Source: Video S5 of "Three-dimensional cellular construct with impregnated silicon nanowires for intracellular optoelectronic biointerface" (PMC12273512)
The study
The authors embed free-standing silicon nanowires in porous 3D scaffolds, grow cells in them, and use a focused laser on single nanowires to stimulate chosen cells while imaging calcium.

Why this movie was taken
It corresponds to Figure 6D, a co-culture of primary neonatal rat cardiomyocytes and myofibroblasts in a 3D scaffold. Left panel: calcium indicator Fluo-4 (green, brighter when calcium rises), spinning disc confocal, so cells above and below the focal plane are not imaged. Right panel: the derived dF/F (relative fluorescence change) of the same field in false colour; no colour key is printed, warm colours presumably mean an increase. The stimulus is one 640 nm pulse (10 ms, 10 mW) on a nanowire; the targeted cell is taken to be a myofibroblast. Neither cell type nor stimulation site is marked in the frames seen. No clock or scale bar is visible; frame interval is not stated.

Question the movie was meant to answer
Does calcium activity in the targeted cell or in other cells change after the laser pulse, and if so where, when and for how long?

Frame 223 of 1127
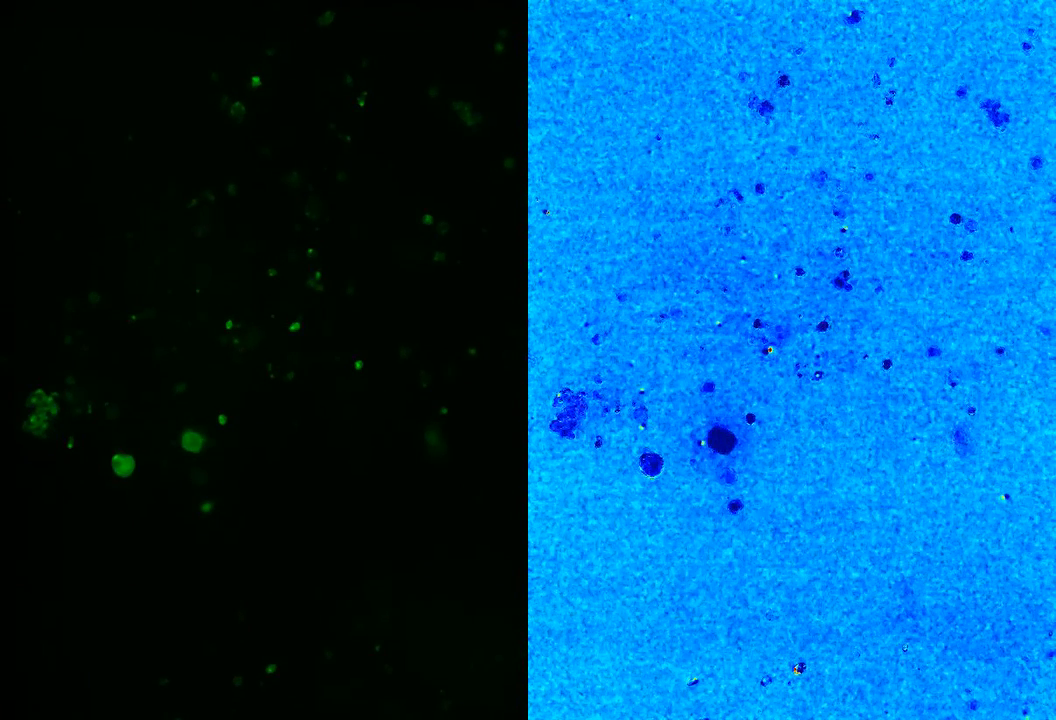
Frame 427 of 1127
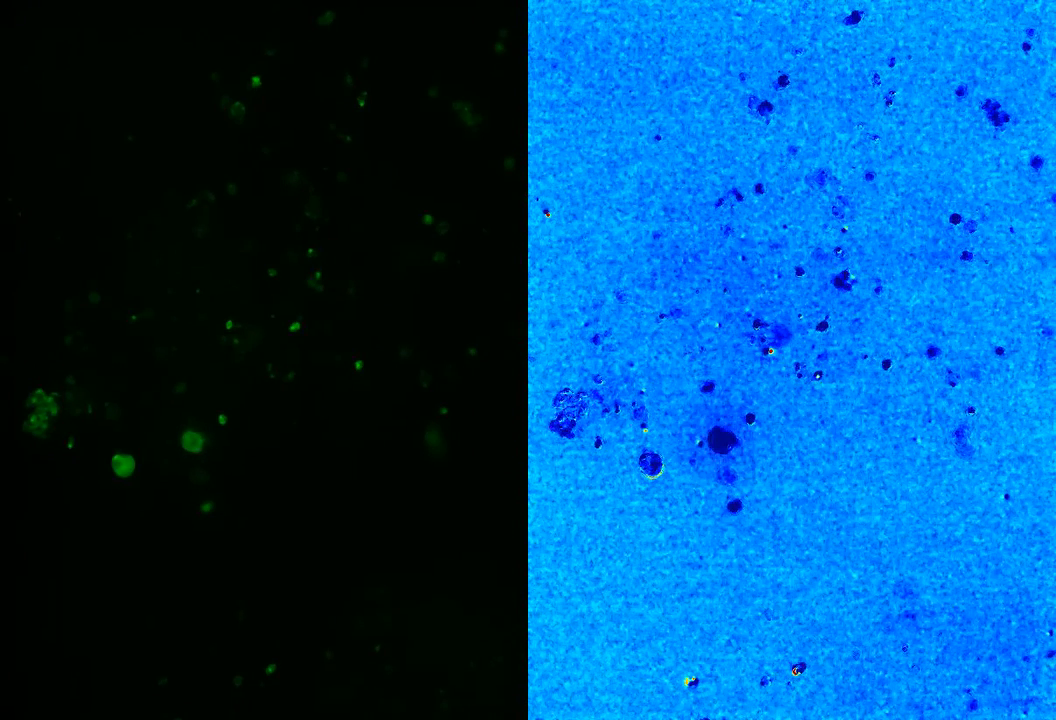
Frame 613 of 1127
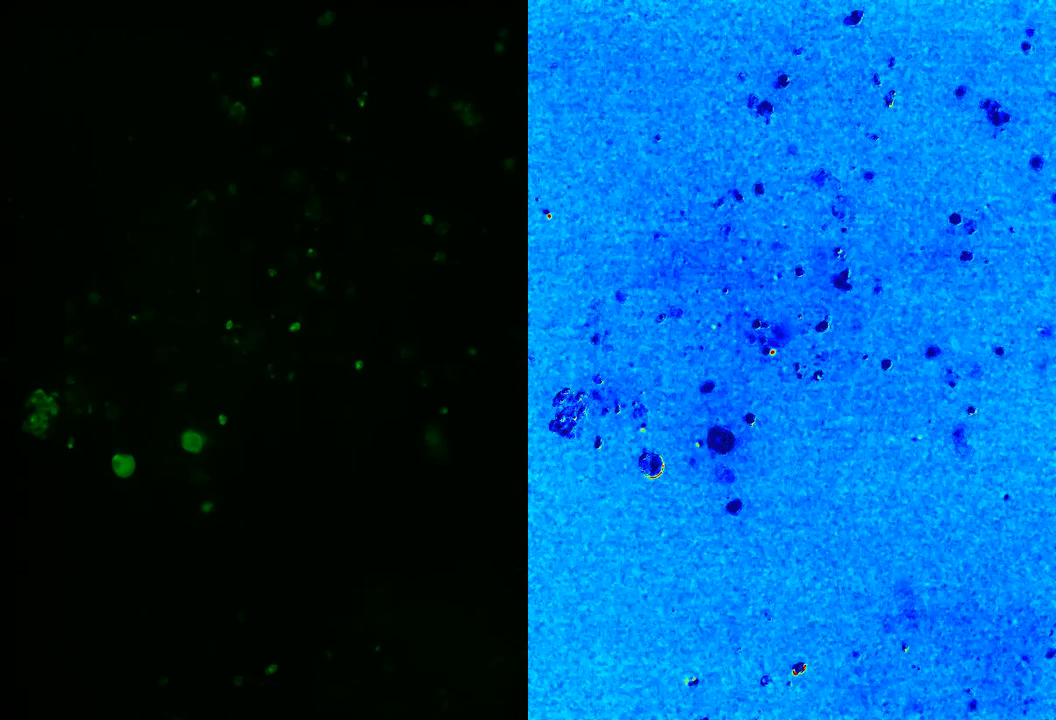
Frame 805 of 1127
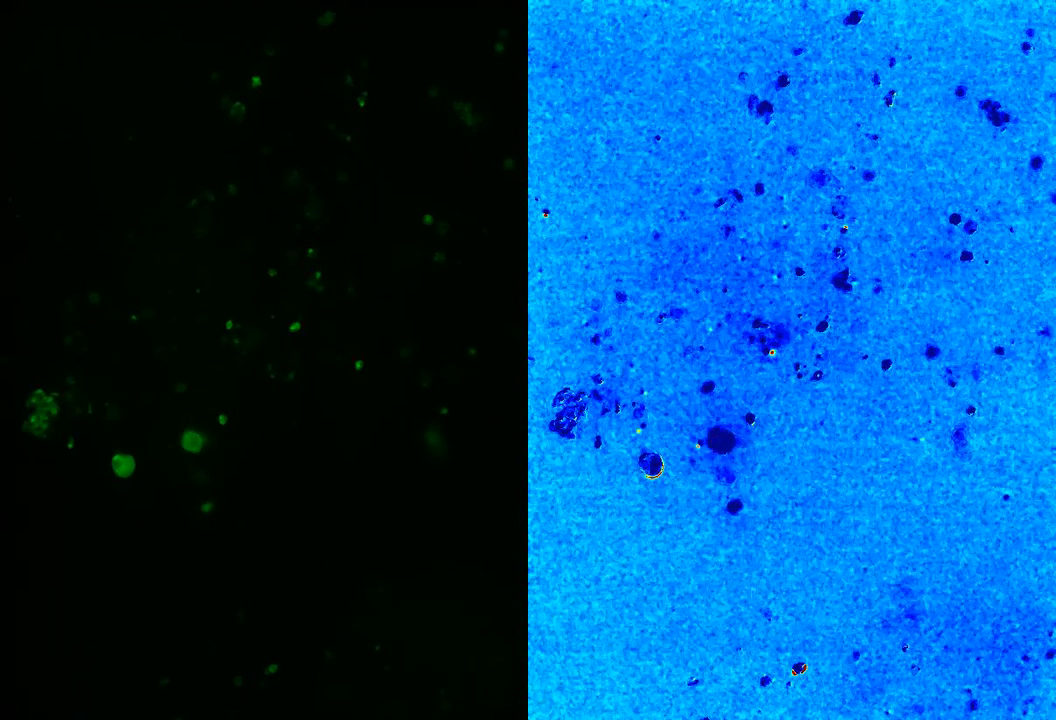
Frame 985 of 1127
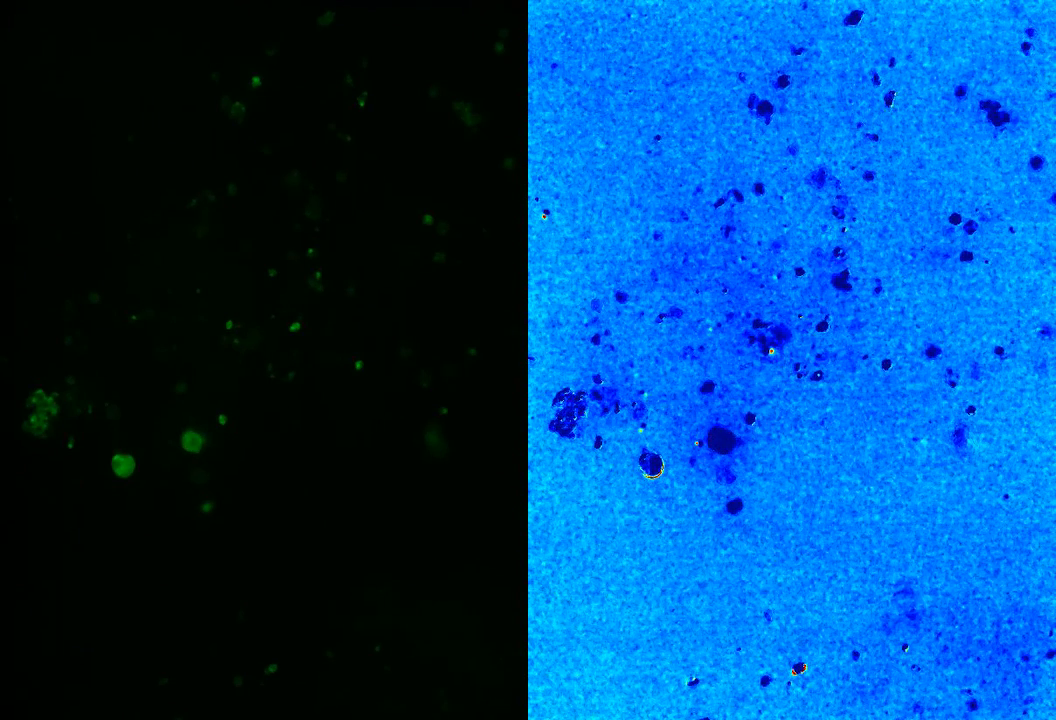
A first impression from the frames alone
The oscillator passes through three timing regimes: slow, then smoothly quicker and regular, then slower and jittery, with little change in peak height. Seen: release times in the notes and spacing in the kymograph give waits of about 48, 41, 36, 30, 24 frames from 168 to 299 (a smooth acceleration), then 30-38 from about 299 to 601, then 29-46 with neighbouring waits jumping (33 then 43; 29 then 46). Rise, plateau and peak Fluo-4 stay similar, so mainly the silent wait changes. Known: in other cell types, store-driven calcium oscillations often combine a recovery period with a chance trigger, so spread tends to grow with mean wait. Inference: a slow control variable (IP3, store refilling, channel sensitivity, heat or light dose) may have moved the cell towards and then away from more deterministic firing. The shortest wait of 24 may approach the refractory limit. Acceleration starts before any visible disturbance, so a laser cause is not shown.

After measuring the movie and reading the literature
Beating heart cell speeds up, then slows
In one movie, one cell taken to be a heart muscle cell beats faster for about six seconds after the laser pulse and then partly slows, which the paper itself reports and plots; a later switch to jittery beating is not statistically solid.

The tests that would decide cause cannot be run: there is no unstimulated control, no repeat of the pulse known to us, and no comparable beating cell in any of the four other movies. What follows concerns one cell in one movie, with 29 intervals.

The paper takes this cell to be a spontaneously beating cardiomyocyte, and its "bright inactive neighbour" is the target. I timed 30 beats in the Fluo-4 panel and checked them in the dF/F panel. The first reader's numbers are correct: waits of 37-48 frames, falling to 24 near frame 299, about 33 to frame 601, then 29-46.

Most of this is published. Figure 6D plots the same cell; 12 of 12 peaks match the movie at about 30 frames per second. The text gives 0.74 Hz rising to 0.98 Hz for about six seconds, then a decrease. I measure 0.71, 0.98 and, late, 0.82 Hz.

Several parts of the claim fail. The late "jittery regime" disappears once its boundary is allowed to vary (p=0.105). The wait said to show acceleration before any disturbance, 41.7 frames, lies inside the pre-pulse range. There is no silent wait: fluorescence falls almost until the next beat, and shorter waits leave higher troughs (Spearman -0.93). Cut-off of the decay explains much of the raised resting level, although 7 of 8 post-pulse troughs still lie slightly above that prediction. Nothing measured bears on IP3 or stores.

The speed-up itself exceeds chance (p=0.0034 at the pulse, 0.035 anywhere), but an unrestricted change-point test gives only p=0.06, from four baseline waits. Laser causation is plausible, not shown.

One side result deserves a caution. At the pulse, all 31 of 31 other bright objects brighten together, and again 31 of 31 near frame 453, just after the published plot ends; no other epoch among 520 does this. Acceleration did not follow the second event. Yet the target rises most in both events, about three standard deviations above the others, and the rise does not scale with brightness. So part of the published target "transient" is field-wide, a target response on top is not excluded, and the cause is unresolved.

Verdict: a real speed-up and partial relaxation, already in the paper. The extra regime and the proposed mechanism are not established.

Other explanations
1. Spontaneous drift of rate coinciding with the pulse. For: 1 cell, 4 baseline waits, unrestricted change point p=0.06. Against: fixed-position shuffle p=0.0034. About 0.25.

2. A true third, jittery regime after frame 601. For: CV 0.14 against 0.07, Levene p=0.019. Against: boundary-scan p=0.105. About 0.12; compatible with the main explanation, so not exclusive.

3. Store/IP3 oscillator moving towards and away from deterministic firing. For: intervals vary while peaks stay at 72-81. Against: no silent wait; rate and figure fit a beating cardiomyocyte. No measurement of stores exists. About 0.04.

4. Uneven frame spacing or hidden gap. For: the whole field brightens at the pulse. Against: 12 of 12 peaks match the figure clock; decay shift at event 1 is 2.0 frames (mates' SD 1.06, so not excluded at that size) and 0.0 at event 2. Far too small to make 48 into 24. About 0.03.

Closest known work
PMC12273512 (opened; source, nearest): same cell, same acceleration and relaxation. What is left as new: only the unplotted 22.5 s and the scatter, neither of which is statistically firm.
PMC8178324 (opened, passages): interbeat intervals and CV of isolated mouse and hES cardiomyocytes; mouse single-cell means 0.12-5.3 s, which contains the 0.8-1.6 s waits here; no laser stimulus.
PMC9541716 (opened, abstract passages): murine ventricular cultures, beat rate rises transiently on stretch and on release; different stimulus and preparation.
PMC2324058 (not opened, abstract): femtosecond laser starts calcium oscillations in GH3 cells.
PMC5987426 (not opened, abstract): reversible bleaching of a voltage indicator; only a lead for the field-wide brightening.

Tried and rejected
Frame-rate or gap artefact: rejected; a first gap test was malformed (all shifts at the limit) and redone. Drift under 0.25 px. Bleaching about 7 percent, corrected. Left-panel event test: unreliable, 18 of 18 objects also rise at frames 374-380 from compression jumps. Cell-free tiles: uninformative, 146 of 146 rise at the events but also at that control epoch. A third event near frame 1100: 19 of 31 only. Dye dark recovery as the cause of the field-wide events: not supported, since rise does not track brightness (rho 0.12) or the start-of-record excess (rho -0.08), and the target rises most; cause unresolved. Other four movies: largest median tile rises 1.3-2.3 colour steps against 3.8 in the main movie, at differing frames and partly with cell activity, so no clear equivalent (decoding assumes a jet palette). My earlier statement that the target signal was not target-specific is withdrawn as too strong.

